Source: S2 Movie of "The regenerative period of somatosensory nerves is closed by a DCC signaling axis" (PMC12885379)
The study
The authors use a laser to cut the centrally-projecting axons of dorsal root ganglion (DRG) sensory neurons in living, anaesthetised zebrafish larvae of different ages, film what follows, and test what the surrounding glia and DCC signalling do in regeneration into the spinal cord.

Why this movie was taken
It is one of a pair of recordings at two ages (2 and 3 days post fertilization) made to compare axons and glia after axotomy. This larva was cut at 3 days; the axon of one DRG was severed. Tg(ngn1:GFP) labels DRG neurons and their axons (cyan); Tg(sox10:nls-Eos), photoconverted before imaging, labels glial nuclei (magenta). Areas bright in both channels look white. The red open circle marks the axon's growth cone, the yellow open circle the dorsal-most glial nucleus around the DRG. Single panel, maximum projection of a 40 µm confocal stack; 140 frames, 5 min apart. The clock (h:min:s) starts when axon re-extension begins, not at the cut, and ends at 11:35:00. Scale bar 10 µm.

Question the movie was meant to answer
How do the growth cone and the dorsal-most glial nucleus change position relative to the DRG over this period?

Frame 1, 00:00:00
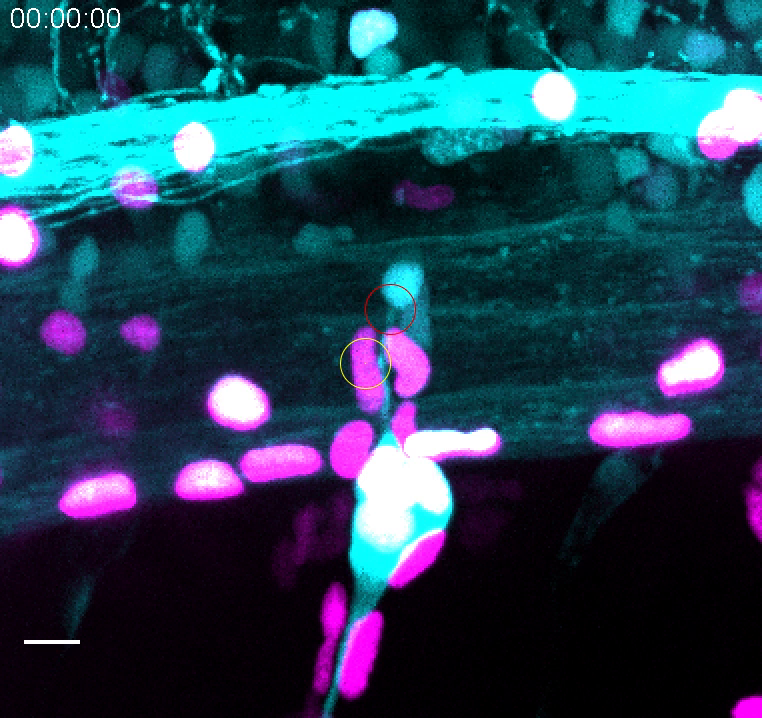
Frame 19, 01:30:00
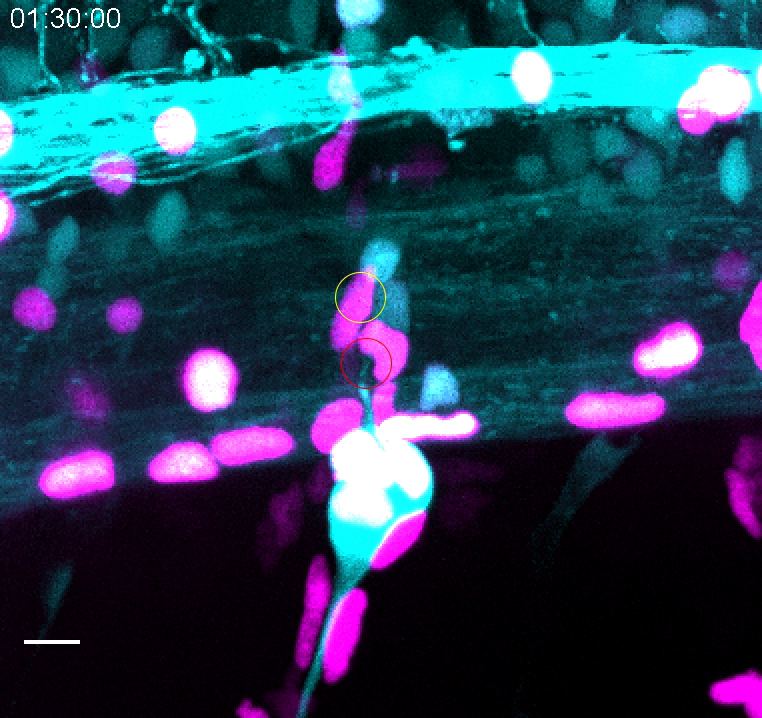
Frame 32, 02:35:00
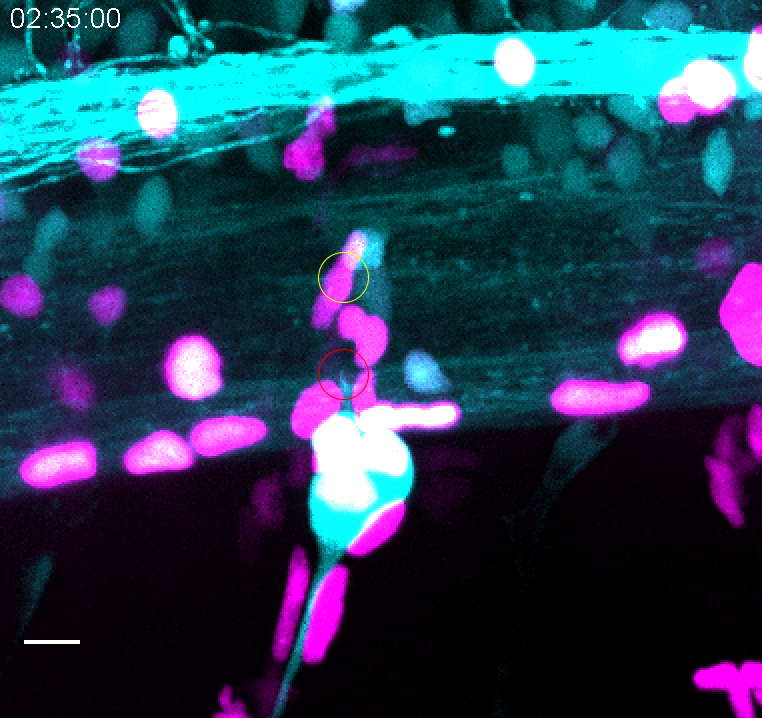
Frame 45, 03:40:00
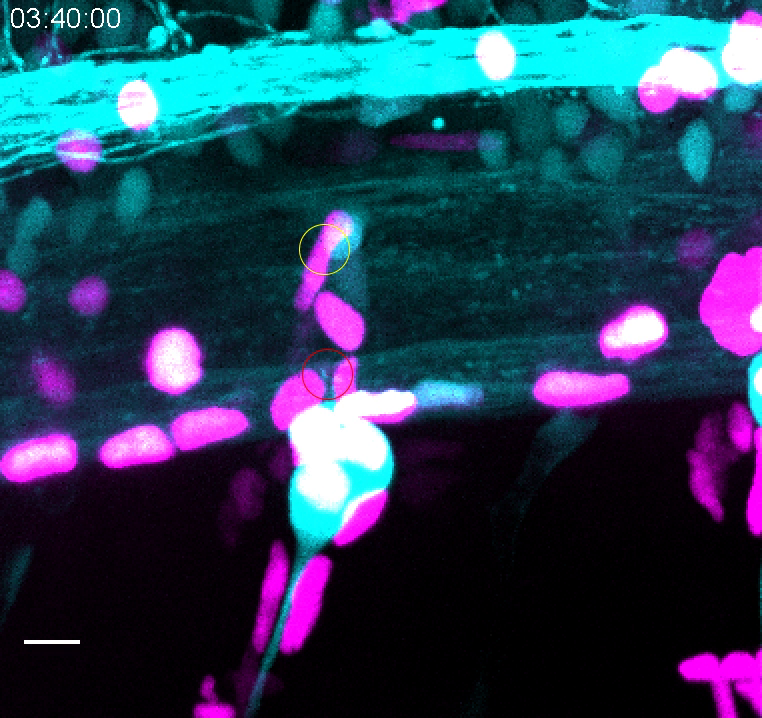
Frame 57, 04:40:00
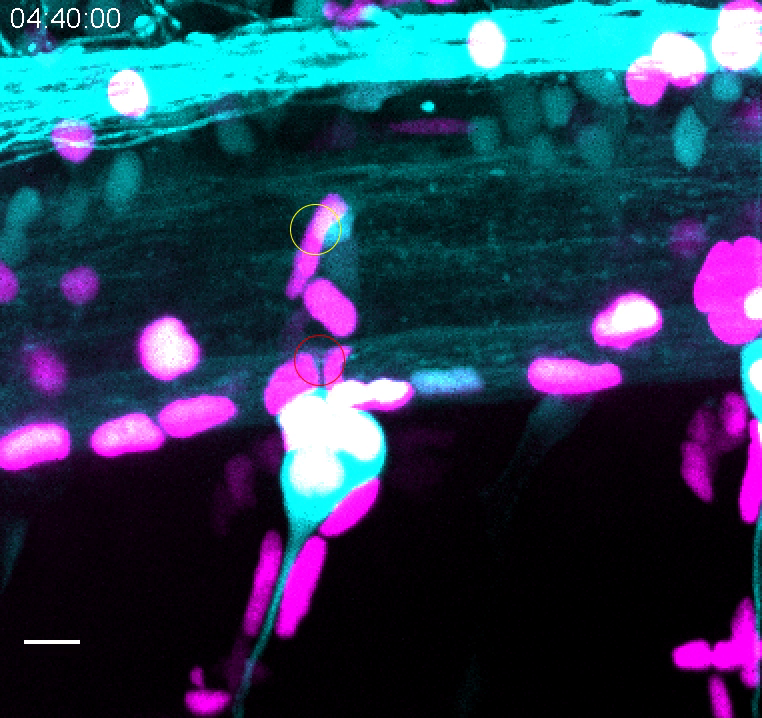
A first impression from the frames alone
The glial cell moves ahead shortly before both axon retractions. Frames: the marked nucleus starts climbing by about 0:20-0:30 while the growth cone is still near 21 µm. The tip then drops to about 14 µm by 0:45. A second glial advance, mostly before 2:10, precedes the drop at 2:15-2:25. Glia behind a growth cone would be expected to follow it, or to fill space after it withdraws; here the glial cell leaves first, twice. Inference: the glial cell could displace the tip, remove an adhesive substrate, or respond to a change in the axon not visible in GFP. Two events in one larva cannot show cause, and the nucleus may lag its own leading process.

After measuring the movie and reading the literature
Glial lead over axon retraction not upheld
A supporting cell does climb the nerve path while the cut nerve fibre pulls back, but in the one clear event the fibre's own fluorescence fades at its far end slightly before the cell moves, and the cell seems to go first mainly because the hand-placed marker stayed too high for about 20 minutes.

What cannot be tested comes first: no other listed 3-day movie carries both labels, and glial membranes, depth and faster sampling are missing. Cause is untested, and this is one larva.

After its central axon is cut, this ganglion's axon is first seen stretched dorsally beside a glial nucleus. Over the next hour the axon shortens and the nucleus climbs. The first reader proposed that the glial cell leaves first, twice.

By the drawn markers that is so, 2 of 2. By the fluorescence it is not upheld. In the one clear event, the red circle stays near 21 µm until frame 7, but the visible tip is already near 16 µm in frames 4-7. The thick end slides steadily from 18-19 µm to 8 µm between frames 2 and 12, while the nucleus's upper edge first moves at frame 5. Distal contrast falls from frame 3 under every mask and blur tried at the middle threshold, with landmark brightness stable. The axon therefore declines first by up to two frames, or both start together.

Some measurements disagree. At the lowest threshold, faint signal still reaches about 20 µm in frame 4, and an added filament of modest brightness would have been missed, so a thin process could have reached the marker. The marker also sits several micrometres above the tip at some other times. In the second event the nucleus rises over frames 26-29, and tip height falls only from frame 30, glia first by two to three frames; yet the shaft's base fades from frame 25. That order is unresolved.

Across the film, 2 of 6 glial bouts are followed by a large axon drop and 4 are not. Three of 6 axon drops follow a large glial advance and 3 do not. Glial advance does not predict axon change after the first hour. These counts use the manual marker. In the 2-day film, two drops of similar size to the second event occur with no glial advance.

The paper offers the ordinary explanation: glia climb similarly after mock injury, so migration is called developmental, and failing axons grow and shrink repeatedly. Ablating glia improves re-entry, so glia do oppose regeneration overall, which does not show that a climbing cell dislodges a tip.

Seen: opposite movements that overlap in time. Inferred: developmental glial migration beside a failing axon, with marker placement producing the first lead. Left open: a short-range coupling, in either direction.

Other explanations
1. Glia displaces the tip or removes its substrate. For: event 2 tip height, and large opposite movements in frames 4-10. Against: axon GFP declines first or together in event 1; 4 of 6 glial bouts lack a retraction. About 0.12.
2. Axon withdrawal releases the glia. For: distal GFP falls at frames 3-4, nucleus steps at 4-5. Against: lead of only 0-2 frames in 1 event; mock-injured glia climb along an intact axon. About 0.15.
3. Common cause such as tissue settling. For: 14 px stage drift in frames 1-7. Against: landmark brightness stable, opposite directions. About 0.1.
4. Markers correct because a faint filament reached them in frames 4-7. For: low-threshold signal in frame 4 and limited sensitivity. Against: a filament near the original brightness would have been detected. About 0.2, overlapping with 1.

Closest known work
Nearest: PMC12885379 (opened, source): same larva type, glia climb and axons fail; only the per-event order is left over, and it is not upheld here.
PMC6996490 (opened): 3 dpf zebrafish DRG axons re-extend to the DREZ and retract again; no glial timing in passages read.
PMC4457030 (opened): regenerating lateral-line axons follow Schwann cell processes; glia ahead of axons but supportive and peripheral.
PMC6362287 (opened): pioneer axons enter before neural crest cells reach the DREZ; retraction bulbs described.
PMC5397050 (opened): axon TNFa and glial ensheathment in development.
PMC7076157 (review, abstract only): glia-growth cone interactions.

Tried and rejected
First tip tracker wandered off the axon: discarded. Thresholds >130 and >160 in a check break at the dim shaft base: not used. From about frame 48 automatic tip finding fails, so whole-movie statistics rest on the manual red marker that I criticise. Two statements in my first draft were wrong: that S1 has no comparable retraction (it has drops of 3.7 and 3.5 µm), and that in event 2 the lead against GFP is at most one frame (tip height gives 2-3). Velocity and circular-shift tests gave no glial lead; in S1 prior glial change correlates +0.22 with later axon change, opposite in sign to glia-driven retraction.

